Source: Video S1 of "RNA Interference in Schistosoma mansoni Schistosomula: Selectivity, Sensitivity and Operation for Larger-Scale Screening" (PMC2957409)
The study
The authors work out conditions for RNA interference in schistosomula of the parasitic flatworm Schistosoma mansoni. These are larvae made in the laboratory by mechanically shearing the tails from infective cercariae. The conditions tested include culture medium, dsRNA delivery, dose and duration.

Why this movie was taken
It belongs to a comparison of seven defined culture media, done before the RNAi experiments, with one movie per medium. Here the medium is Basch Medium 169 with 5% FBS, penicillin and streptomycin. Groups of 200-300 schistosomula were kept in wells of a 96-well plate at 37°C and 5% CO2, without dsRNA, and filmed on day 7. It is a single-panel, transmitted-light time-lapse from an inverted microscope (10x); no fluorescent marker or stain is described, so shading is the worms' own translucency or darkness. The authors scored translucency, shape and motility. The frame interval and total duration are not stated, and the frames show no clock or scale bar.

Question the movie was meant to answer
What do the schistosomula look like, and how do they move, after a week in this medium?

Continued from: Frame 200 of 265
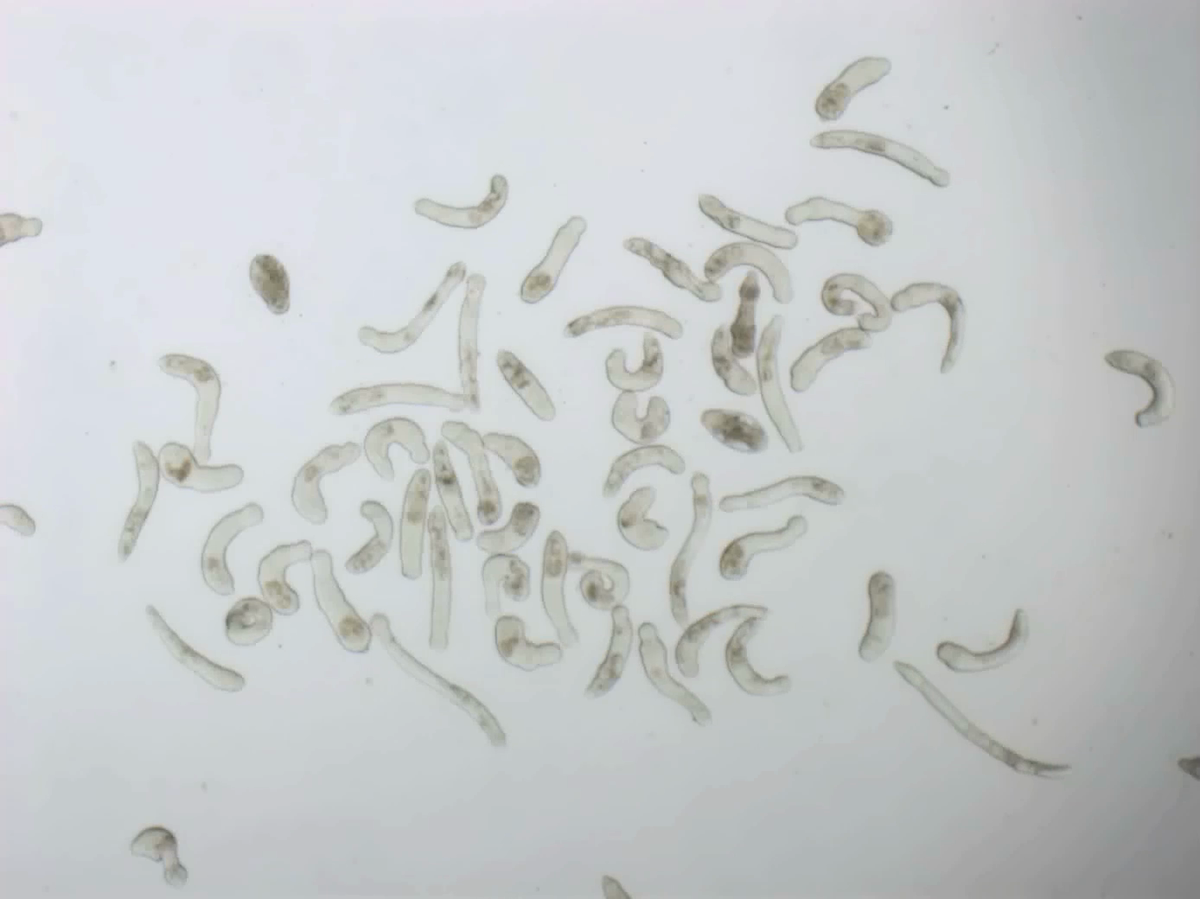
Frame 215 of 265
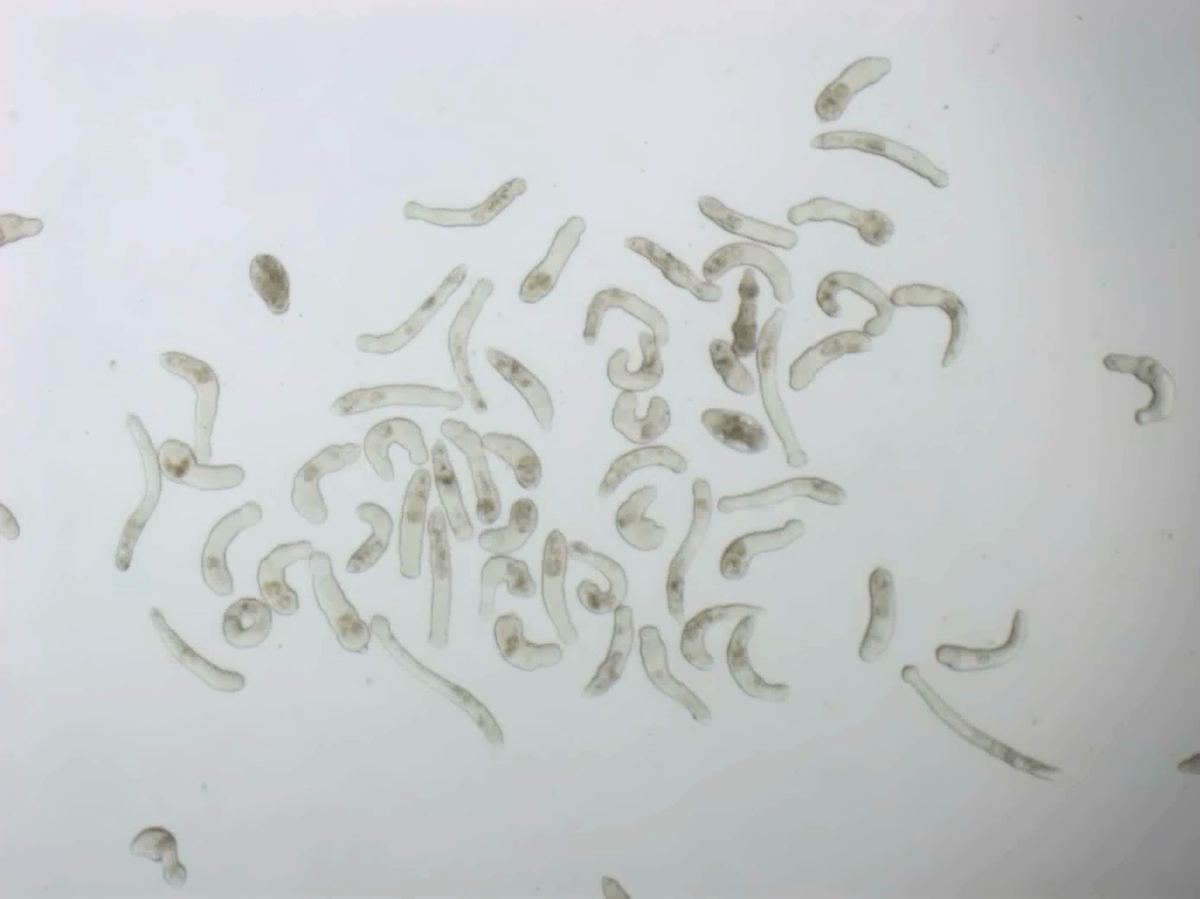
One-sided bending now strengthens in the worm above the C-shaped column. It holds its shallow arch through mid-interval, then folds quickly into an inverted U, so its earlier arching was a mild form of a deeper flexion, probably as longitudinal fibres shorten along its concave flank. Late on, the far-right larva also kinks sharply, while the upright worm of the pair meeting in a V bows and parts its lower tip from its partner.

Extension proceeds elsewhere. The larva at the upper left of the group unhooks its end early and stretches both ways, and the slender left-margin worm lengthens upward, as expected from circular squeezing. The stout slanting worm above the bundle leaves its held contraction, gradually lengthening into an arc.

The lower-right worm blunts its fine upper tip into a small knob and draws in slightly, probably as the local squeeze relaxes. The opaque ovals and constricted body remain still.

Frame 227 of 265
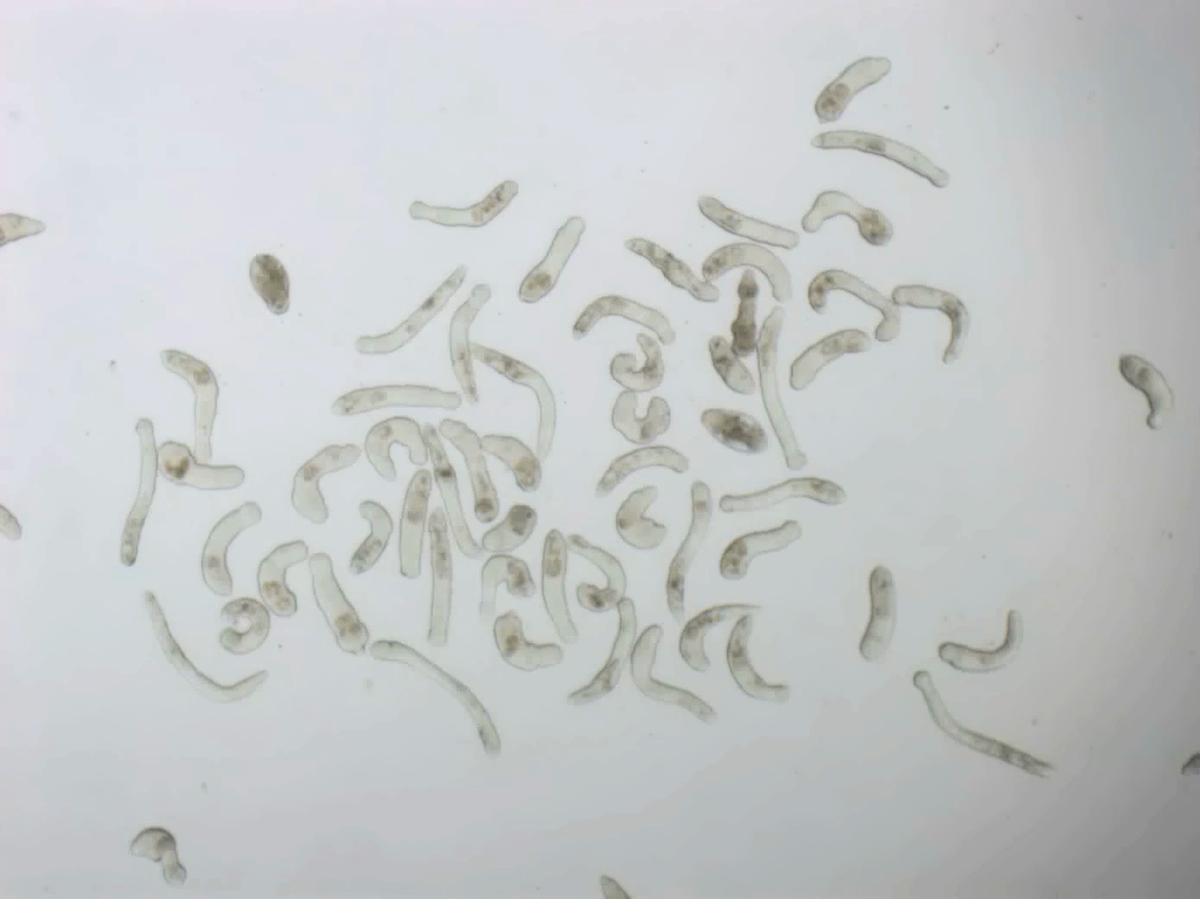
The schistosomula release several strong bends while others stretch. The slanting worm above the central bundle completes its exit from held contraction. It lengthens mostly early, extending at both ends into a long arc, and its dark-patched end reaches a slender neighbour, as expected from circular squeezing. The larva at the lower left edge waits, then late on thins into a long bow with a fine tip.

The inverted U above the C-shaped column opens into a shallow arch, and the ring at the lower left parts late into a C. The far-right larva loses its sharp kink around mid-interval, then thickens into a stout comma. Its flexed flank probably relaxes before longitudinal fibres shorten the body more evenly.

Contraction shows in a small worm right of the bundle, which becomes rounder and darker as its contents crowd together, and in the long worm at the group's lower edge, which draws in and bends its upper end late. The opaque ovals and constricted body remain still.

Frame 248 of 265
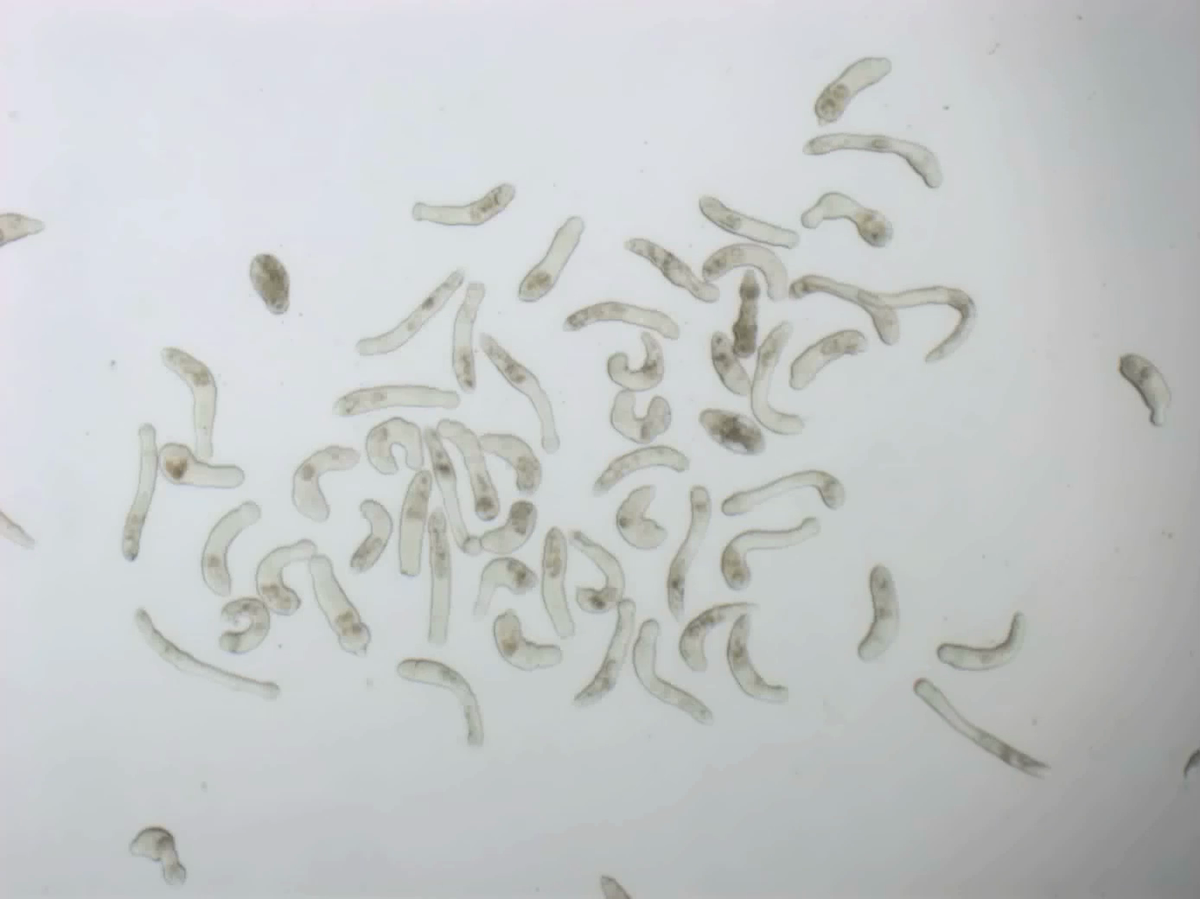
One-sided bending and late stretching dominate this interval. The long worm beside the constricted body steadily curves its lower end and shortens into a stout J, probably as longitudinal fibres contract more strongly on one flank. Two neighbours to its upper right do the opposite. The left one unfolds its dark end early and extends it toward the arched larva. The right one changes little at first, then rapidly thins and reaches across its partner, as expected from circular squeezing. Their different timing again points to individual control.

Near the C-shaped column, one slender worm gradually hooks its dark end while the worm just below it pushes out its pale end. The long bow at the lower left straightens, most clearly late, probably as its flexed flank relaxes. The slanting worm above the bundle draws its lower end inward and loses its arc, so its recent extension was also reversible. The opaque ovals and constricted body remain still.

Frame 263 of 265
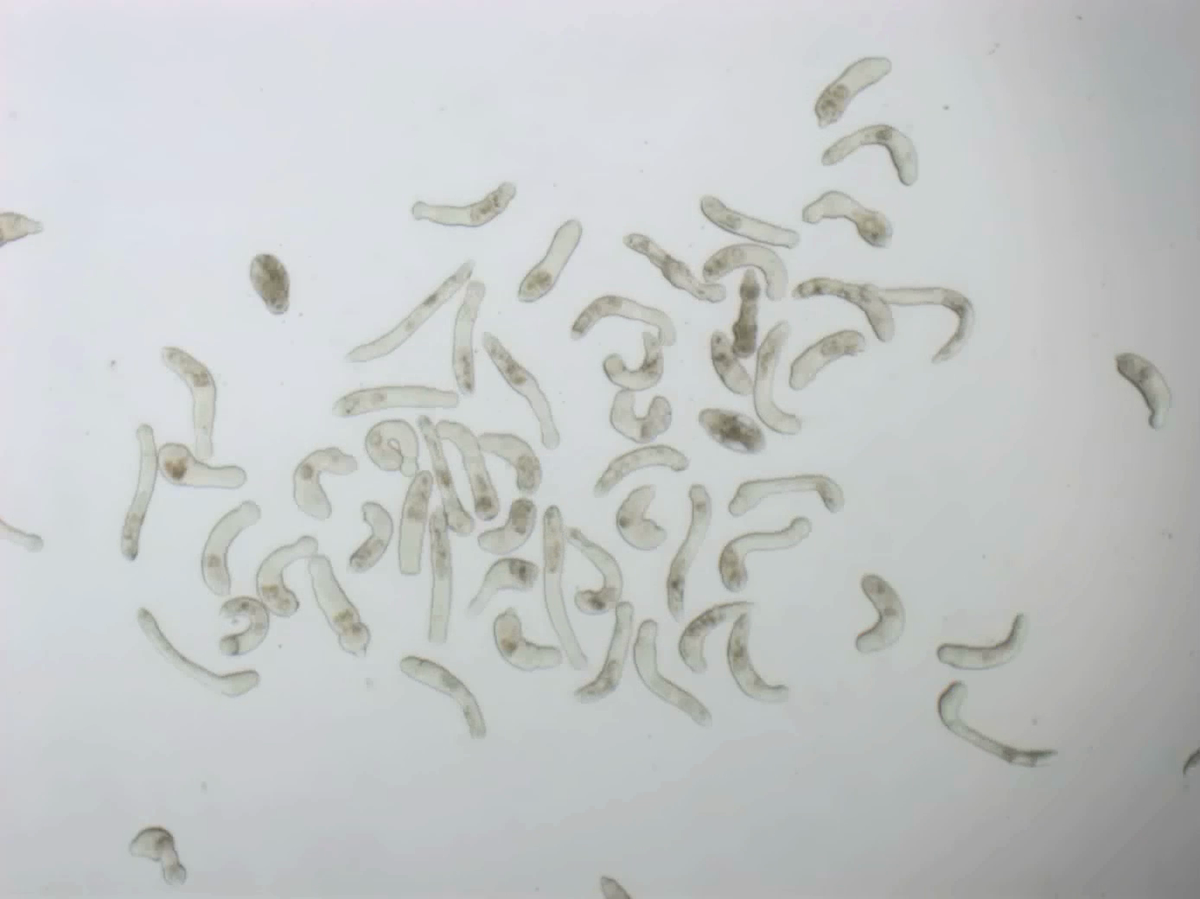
One-sided bending dominates as the film ends, with several larvae probably shortening longitudinal fibres along one flank. The worm above the C-shaped column folds again, its free end turning down over its neighbour, so it has relaxed and repeated the same deep flexion. The long worm near the top right steadily shortens into an arch. At the lower right, the slender straight larva hooks its pale end by mid-interval while its dark end stays fine, and the upright worm nearby curves into a C. In the central bundle, a C-shaped larva curls into a ring.

Others differ: a bundle worm lengthens well downward. The left-hand slanting worm above holds its length until the last few frames, then quickly extends by about a fifth at both ends, as expected from circular squeezing.

The opaque ovals and constricted body have shown no movement of their own, so they are probably dead. Most larvae remain translucent and motile, which supports this medium as a workable day-7 baseline, but one film cannot rank it against the others.

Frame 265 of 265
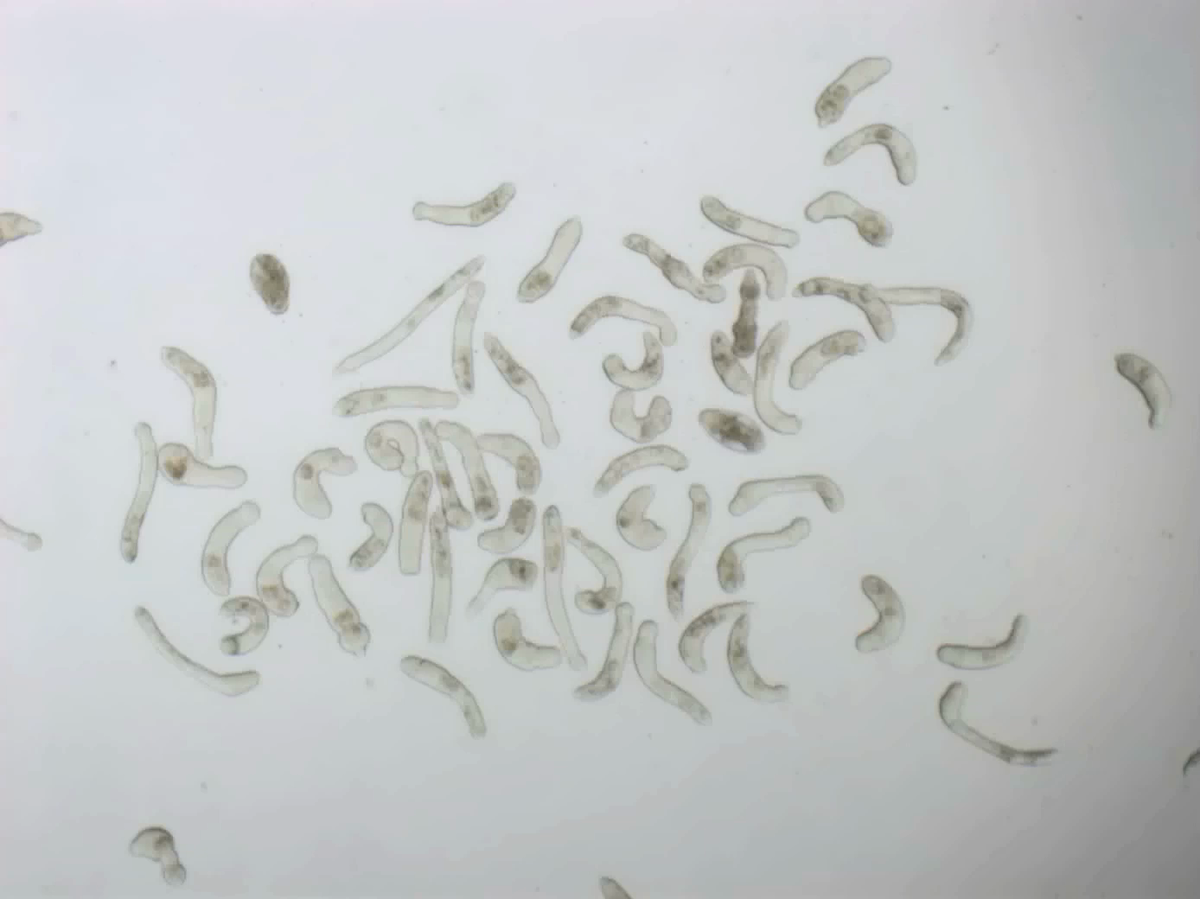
The left-hand slanting worm above the central bundle continues the fast stretch it began just before. Over just two frame steps it becomes roughly a fifth longer again and visibly thinner, leaving it about two-fifths longer than before the stretch began. Both ends advance, and the pale lower end draws out to a fine point. This fits circular muscle squeezing a body of nearly constant volume while the longitudinal fibres relax. Because the ends move in opposite directions, neither seems firmly anchored. This worm has already stretched and shortened more than once in the film, so its muscles still respond quickly after repeated cycles.

Its neighbours barely change over so short an interval, so drift of the medium cannot explain the stretch. Their stillness is too brief to say anything about their health. The opaque ovals and constricted body also stay as they were, which adds little to the longer record that they are probably dead.

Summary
Each schistosomulum is a soft, fluid-rich body whose muscles work against its own nearly constant volume. By general flatworm anatomy, circular muscle thins and lengthens it, longitudinal muscle shortens it, and one-sided shortening bends it. The larvae showed all three shape changes; the muscle assignments are inferred. By frame 30 one worm had shortened by about a third while others coiled, and by frame 46 a ring and a coil were reopening. The slender worm at the top of the group grew by about half, extending a thin tip by frame 46; it was withdrawing it by frame 71 and was close to its earlier length by frame 86. Barrel-shaped contractions at frame 127 relaxed by frame 168. The lower-right worm drew out long and fine by frame 200, then hooked by frame 263. The same slender worm stretched again by frame 156 and once more, quickly, in the last few frames. Neighbours kept separate timing, which argues for individual neuromuscular control. Most stretching brought little travel; the one possible crawling step, by frame 156, was under a tenth of a body length. Two opaque ovals and a constricted body never moved on their own; neighbours only nudged or tilted them.

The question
After a week in Basch medium with 5% serum, most larvae are translucent, smooth-outlined and varied in shape, from slender rods to C-shapes and stout barrels (frames 1, 71, 144, 200 and 265). They move by reversible stretching, shortening and bending, mostly in place, as others describe for cultured schistosomula (PMC3894222). The amount of shape change is about the same in the first, middle and last thirds of the film, so there is no general decline. Three dark bodies are probably dead, and could date from the tail shearing. In the sister films, shape change per worm area is about half as large or less in DMEM and RPMI, similar in M199 and almost absent in Schneider's, where most bodies are dark, still ovals like the two here. The movie answers the question clearly for appearance and kind of movement, but only partly for vigour: without a frame interval, speeds cannot be given, and immobility does not prove death. Each film shows one part of one well, so the comparison is suggestive and cannot establish overall survival.

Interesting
First, the slender top worm stretched and shortened unevenly. In frames 30-46 its pale part lengthened by roughly two-thirds and its dark-patched part by less than a third. In withdrawal the dark-patched part shortened first (frames 57-71) and the pale part later (frames 71-86). Muscle or stiffness may differ along the body, or gut contents may resist stretch; some trematode larvae have different muscle in front of and behind the ventral sucker (PMC4571110). I am fairly sure of the pattern in this worm, less of its cause. Tracking segment lengths in many worms, then staining muscle with phalloidin, would test this.

Second, some larvae in the C-shaped column stay curled throughout, the lowest nearly unchanged, while neighbours reshape. This could be tonic contraction, a resting posture or early damage. The persistence is fairly clear; its meaning is not. Longer filming, a viability dye and a muscle relaxant could separate these.

Third, larvae stretch strongly yet rarely travel, and both ends often advance together. Poor attachment to the well is my guess, with moderate confidence; a lack of directional cues is an alternative. Filming on coated or textured surfaces, or in narrow channels, with and without a host-derived chemical gradient, would distinguish them.

